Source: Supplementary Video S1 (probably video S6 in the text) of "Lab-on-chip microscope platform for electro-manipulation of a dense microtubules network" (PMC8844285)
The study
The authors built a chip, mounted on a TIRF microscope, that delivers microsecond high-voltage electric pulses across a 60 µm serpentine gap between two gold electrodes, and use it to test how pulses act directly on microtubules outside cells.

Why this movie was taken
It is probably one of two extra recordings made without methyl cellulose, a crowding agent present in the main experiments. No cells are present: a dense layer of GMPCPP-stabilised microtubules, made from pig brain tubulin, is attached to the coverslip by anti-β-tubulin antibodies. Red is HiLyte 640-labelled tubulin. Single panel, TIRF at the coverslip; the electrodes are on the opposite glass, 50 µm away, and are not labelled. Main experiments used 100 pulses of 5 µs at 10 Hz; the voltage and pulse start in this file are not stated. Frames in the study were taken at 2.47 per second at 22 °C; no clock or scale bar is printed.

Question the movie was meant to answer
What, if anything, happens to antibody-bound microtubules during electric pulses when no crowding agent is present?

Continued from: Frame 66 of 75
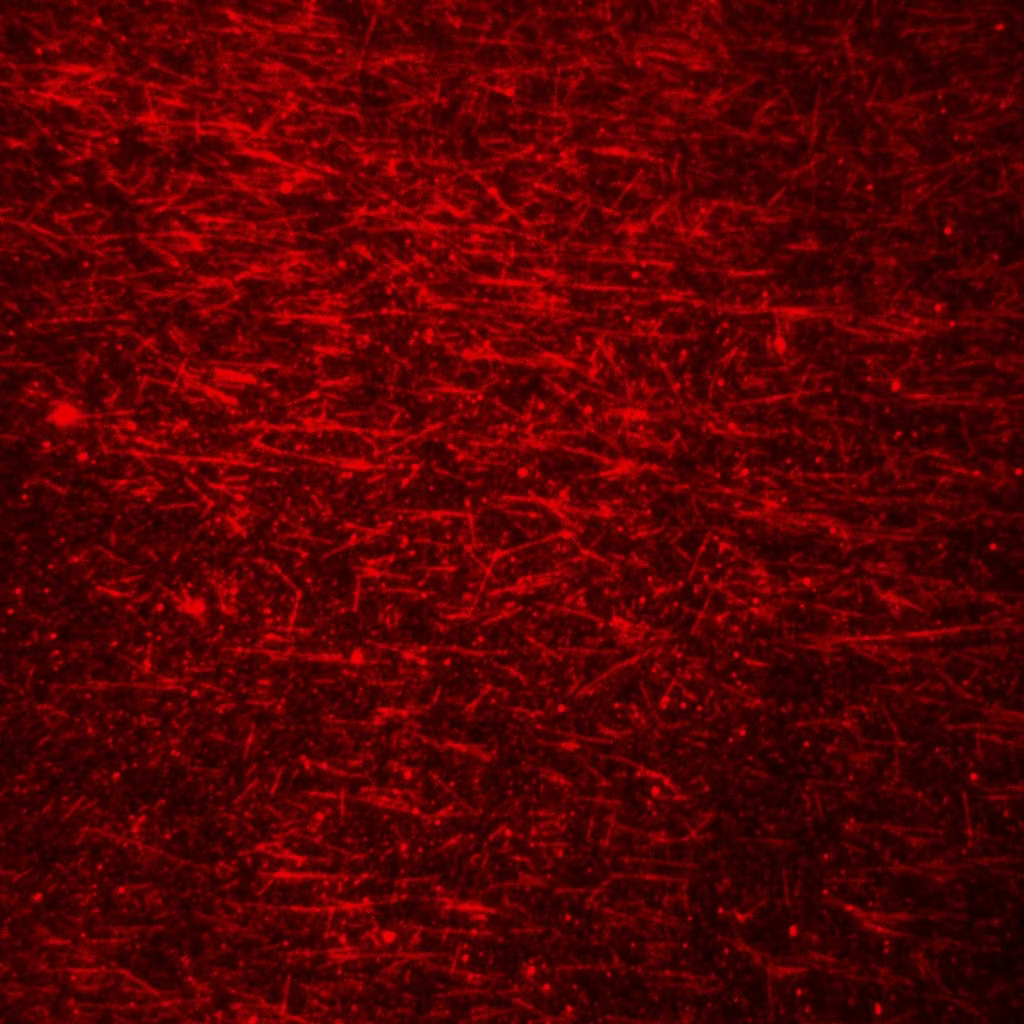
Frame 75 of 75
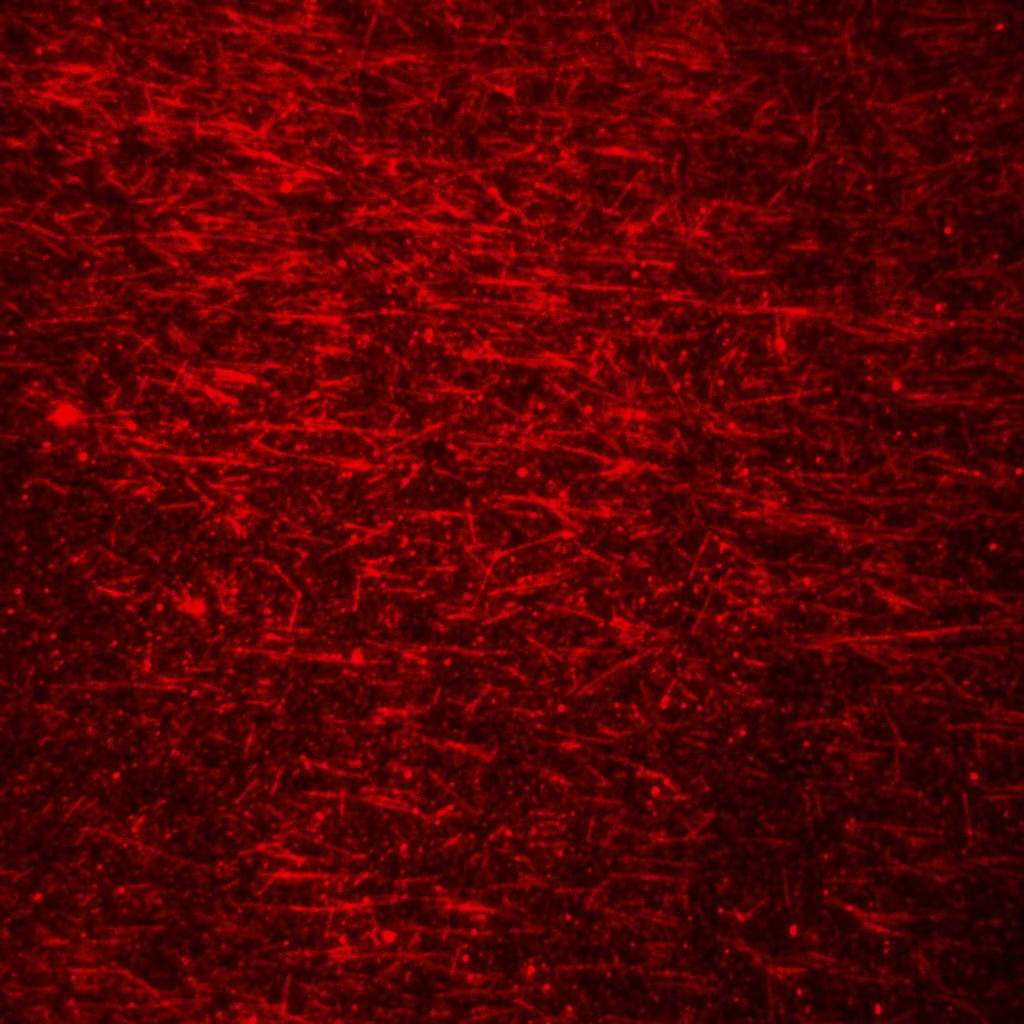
The surviving microtubules have become almost still again. Over the last 3 to 4 s, to about 30 s at the stated frame rate, new loss falls close to the level before the episode. The hairpin, the sharply angled filaments and the long lattices on the shared axis keep their shape and place. One exception helps: a filament that had turned across the shared axis during the losses keeps wavering, and its lower part leaves that position in the last second. It is probably held at few points and moving thermally, which makes the stillness of the rest a sign of firm tethering.

This quiet fits a train of about 10 s that began near 16 s and has now ended, though the weakly held filaments may simply be used up. Either way, surviving lattices do not unravel from their ends, as expected for GMPCPP, and nothing regrows.

Without methyl cellulose, then, this dense mat lost a minority of its microtubules in an abrupt, limited episode, probably mostly as tethers failed and whole filaments let go. The pulse timing is inferred, so the field as cause remains likely rather than shown.

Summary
Each microtubule is a tube of αβ-tubulin dimers, held to the glass by anti-β-tubulin antibodies at probably many points along its length. GMPCPP keeps the lattice from collapsing. A filament can therefore leave the TIRF layer quickly if its lattice breaks, its tethers fail, or both.

At the stated frame rate, the mat stayed essentially unchanged for almost 16 s, with no measurable fading along the filaments. Between about 15.8 and 16.2 s, several filaments abruptly disappeared or shortened. Loss was fastest at the start, with about half of it over in the first 2 s, and then slowed until it stopped near 26 to 27 s. Some filaments swung about a point before vanishing, and others went within a frame or two. Those lying across the shared axis suffered most, whereas many along it, and bright aggregates, stayed in place. From about 27 to 30 s the survivors were almost still, apart from one loosely held filament, with no visible regrowth or unravelling.

The episode lasted about 10 s, as a 100-pulse train at 10 Hz would, and the study's sparser companion recording loses filaments over almost the same frames. No frame marks the pulses.

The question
Without methyl cellulose, a minority of antibody-bound microtubules left the glass selectively within about 10 s, while much of the mat survived. Frames 1 to 40 give the stable baseline, frame 41 the onset, frames 46 to 66 the continuing loss and frame 75 the quiet end state.

Detachment is the better reading. Filaments here swivel before going, and in the companion recording, where single filaments can be followed, most of those lost go whole. The study's supplement likewise presents its recordings without methyl cellulose as detachment under the pulses. Some breakage cannot be excluded in so dense a mat.

The movie answers the question partly. It shows the loss clearly, and survivors keep nearly all their brightness, which argues against bleaching or defocus. It does not show pulse timing, voltage or an unpulsed control, so the field is the likely cause rather than a proven one. Direct electrical pull and pulse-driven flow cannot be separated, and a crowded sample would be needed to learn what methyl cellulose changes.

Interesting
1. Filaments across the shared axis were lost more often: about 28% of the filament signal lying more than 45° from the axis on average, against about 14% within 15° of it. The companion recording shows the same bias, more strongly. A lengthwise electrical pull or flow drag could explain this, but so could weaker tethering of filaments not aligned at loading. Confidence in the bias is high, in its cause low. Test: rotate the mat relative to the electrodes and score survival by angle.

2. Loss was uneven. A band along one side of the mat, roughly parallel to the shared axis, lost about 3 to 5% of its filament signal, against roughly 16 to 29% over most of the rest. The companion recording also lost least on that side. If both were mounted alike, this favours a field that varies beneath the serpentine gap over chance differences in antibody density. Confidence in the pattern is high, in its cause moderate to low. Test: map losses against electrode position and labelled antibody density.

3. Several sharply angled filaments, and a hairpin uncovered during the losses, survived. Bent lattices might be expected to break first, so dense tethering may outweigh bending strain; some may instead be two meeting ends. Confidence is low. Test: vary antibody density, measure curvature and survival, and use fiducial beads to detect flow.

